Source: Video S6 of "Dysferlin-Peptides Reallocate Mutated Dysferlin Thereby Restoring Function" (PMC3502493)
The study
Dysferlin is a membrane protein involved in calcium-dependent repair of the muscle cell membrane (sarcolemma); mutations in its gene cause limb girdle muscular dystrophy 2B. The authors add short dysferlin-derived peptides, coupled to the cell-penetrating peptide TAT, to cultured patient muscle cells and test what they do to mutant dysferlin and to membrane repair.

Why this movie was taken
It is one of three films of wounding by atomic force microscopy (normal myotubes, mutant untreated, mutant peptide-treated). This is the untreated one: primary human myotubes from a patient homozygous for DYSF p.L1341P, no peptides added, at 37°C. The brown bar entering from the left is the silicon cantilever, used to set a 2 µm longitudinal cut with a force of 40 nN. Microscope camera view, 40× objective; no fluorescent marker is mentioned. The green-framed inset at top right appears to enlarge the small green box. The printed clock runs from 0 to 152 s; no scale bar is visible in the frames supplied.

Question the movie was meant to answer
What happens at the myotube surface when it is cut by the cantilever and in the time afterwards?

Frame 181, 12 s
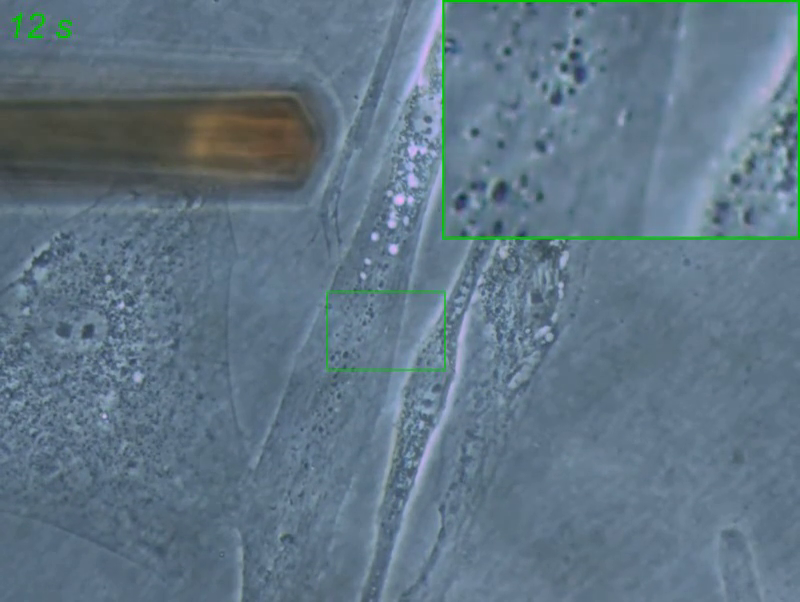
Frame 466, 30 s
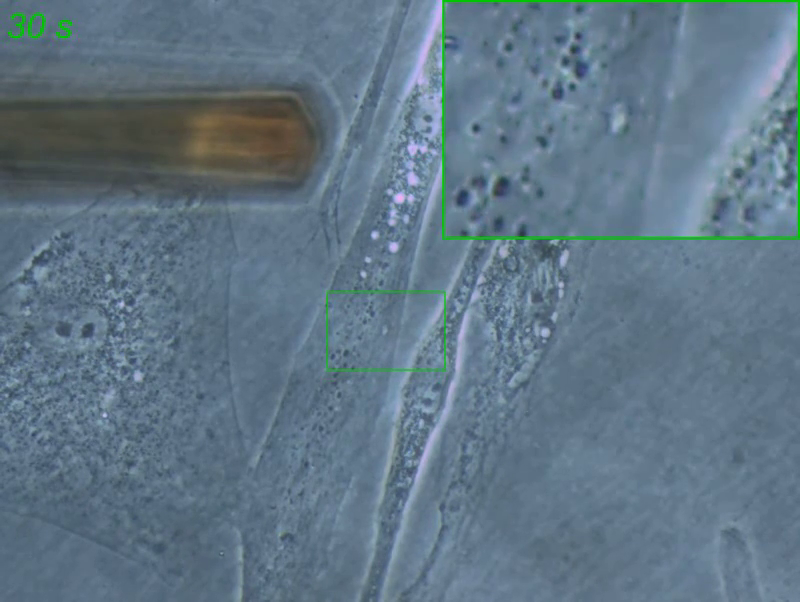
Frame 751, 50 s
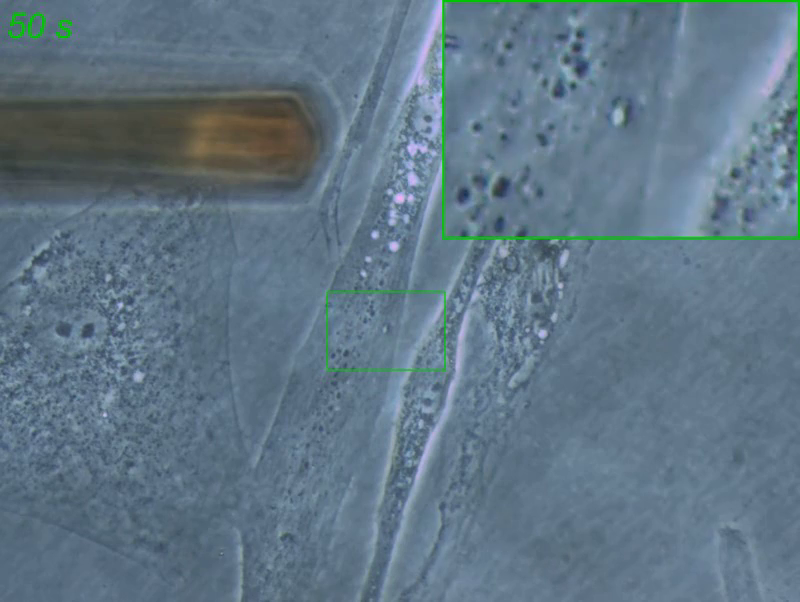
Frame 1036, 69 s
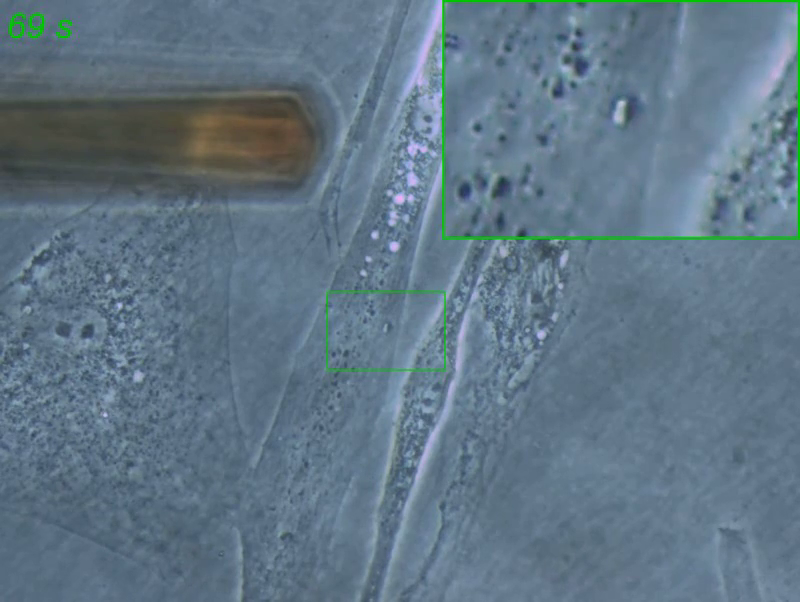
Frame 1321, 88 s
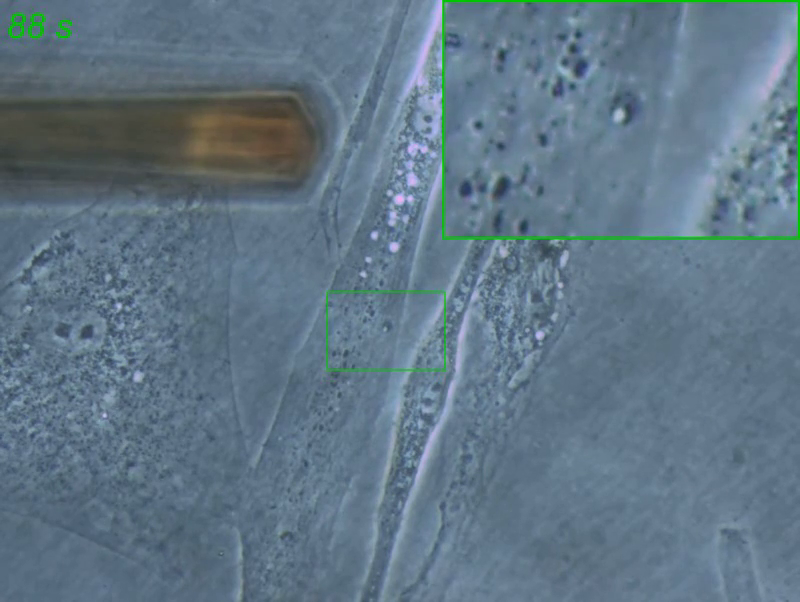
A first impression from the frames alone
The wound body lengthens and shortens in two slow cycles, then stops. Seen (from the notes and inset): the body is long at about 35 s, short by 45 s, long again at about 62 to 69 s, short by about 79 s, then compact to the end. The two shortenings finish about 34 s apart. Nearby granules keep their sharpness, arguing against focus change as the main cause. Inference: this is not steady closure or steady gaping. Cyclic pull of an actomyosin cortex, bleb inflation and retraction, repeated vesicle addition, or calcium-linked attempts at repair could produce it. Two cycles are too few to prove rhythm.

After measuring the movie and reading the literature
Muscle wound mark lengthens, shortens twice, then settles
In the one filmed wound of an untreated muscle cell with mutant dysferlin, the bright mark at the wound did not simply keep growing: it lengthened and shortened twice in about 80 seconds, by two different shape changes, and then stayed small.

What cannot be tested comes first. The film records one untreated wound (1 of 1), with no dye, membrane or calcium channel. Cause, mechanism, and any link to the dysferlin mutation stay untested.

The source paper says that this lesion 'continuously increases in size' and shows it at 6, 20 and 90 s. The frames between tell a different story about the bright body at the wound.

It is not visible before the cantilever touches, once stage movement is corrected. It starts as a speck about 1 µm long and reaches about 1.9 µm by 30-36 s. It is short at 43-46 s, long again at 66-71 s (about 1.7 µm), short by 79-83 s, and stays near 1 µm for more than a minute (scale by eye from the figure bar). The swings far exceed the scatter and appear in the unmagnified panel, although that trace agrees only moderately (0.70). Granule sharpness does not explain them; smoothed local granule contrast correlates 0.40, so a small optical contribution remains possible. The observation is confirmed.

'Two cycles' suggests the same act repeated. The two events differ. In the first the body swells, its lower end advances, and it separates into a bright part and a dim ring-like upper part that disappears at about 42 s. After a brief bright spot at 48-49 s, the second extends only the upper end and withdraws it while dark material takes its place. A rhythm is therefore unsupported. Against my reading, the total bright-plus-dark area also dips at both shortenings (489 to 391, 594 to 509 px), on a rising trend, so a shared process is not excluded.

The best inference is a small raised structure, a bleb or plug, remodelled twice (about 45%). It outshines cell-free areas, which argues against a bare hole, although phase halos weaken this. Dysferlin-deficient fibroblasts fail to bleb in hypotonic shock, mild evidence against. Failed closing or successive vesicles remain possible. Dye entry would separate them: an open gap predicts continuing entry, a sealed bleb does not.

The sequence appears in 0 of 2 other AFM movies: the peptide-treated mark fades by about 19 s (measured), and no mark is seen in the normal cell (by eye).

Bleb expansion and retraction is known, and so is failed repair in dysferlin-deficient myotubes. Searches found no report of this sequence. What is left as new is modest: the bright body is smaller at 90 s than at 20 s, contrary to simple continuous growth, while the dark area around it is larger. This does not show healing.

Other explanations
1. A gap that opens, partly closes, reopens and partly closes (failed resealing): about 20%. For: maximum length about 1.9 µm matches the 2 µm cut; the paper calls it a lesion; the disturbed area dips at both shortenings. Against: brighter than medium; the lost bright area becomes dark material, not normal surface. Needed test (dye entry) cannot be run.
2. Several vesicles or vacuoles appearing and vanishing in turn at the cut: about 15%. For: ring-like upper lobe at 34-41 s, separate spot at 48-49 s. Against: the second lengthening is smooth over about 17 s.
3. Bright and dark contrast redistributing within a structure of roughly constant size: about 10%. For: disturbed area falls only 14% (594 to 509 px) when bright area falls 41% at 71-83 s. Against: edges move continuously; disturbed area also falls, and rises overall.
4. Actomyosin rhythm: about 5%. Two unlike events, then at least 65 s without another.
5. Focus, drift or compression as main cause: about 2%. Controls are nearly flat, though smoothed local granule contrast correlates 0.40.

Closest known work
Nearest: PMC3502493 (source, opened): the same wound; reports continuous growth. New: the measured two-phase time course of the bright body, in 1 wound.
PMC3274833 (passages opened): laser wounds in dysferlin-deficient human myotubes, integrity not restored over 280 s, images every 20 s; no repeated shape change in those passages.
PMC4632591 (passages opened): blebs as expansion-retraction cycles, a model, not a wound. Same kind of motion, different setting.
PMC6223217 (passages opened): review naming blebbing as a way to remove damaged membrane; no repeated lengthening in matched passages.
PMC4639325 (passages opened): dysferlin-deficient fibroblasts do not bleb in hypotonic shock; other cells and stimulus, mild evidence against a bleb.
PMC8877144 (opened by keyword only: bleb, oscillat, retract, cycle gave no match): annexins at human myotube wounds.
PMC5964096, PMC4880901 (search openings only, not opened): pore closing in Dictyostelium; resealing after nano-puncture.

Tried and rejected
Focus, drift, duplicate frames and inset magnification as main causes: rejected, with the 0.40 smoothed contrast correlation noted. Pre-existing particle: not visible before contact, though contrast there is low. Regular rhythm: unsupported (different ends, extra pulse at 48-50 s, only two events). My earlier wording that bright-plus-dark area does not follow length was too strong: it dips at both shortenings. Lowest threshold after 102 s discarded because it merges with background. The body dims near 150 s, possibly a whole-image change; not interpreted. Early S7 areas include nearby pale cytoplasm, so only the fading is used.

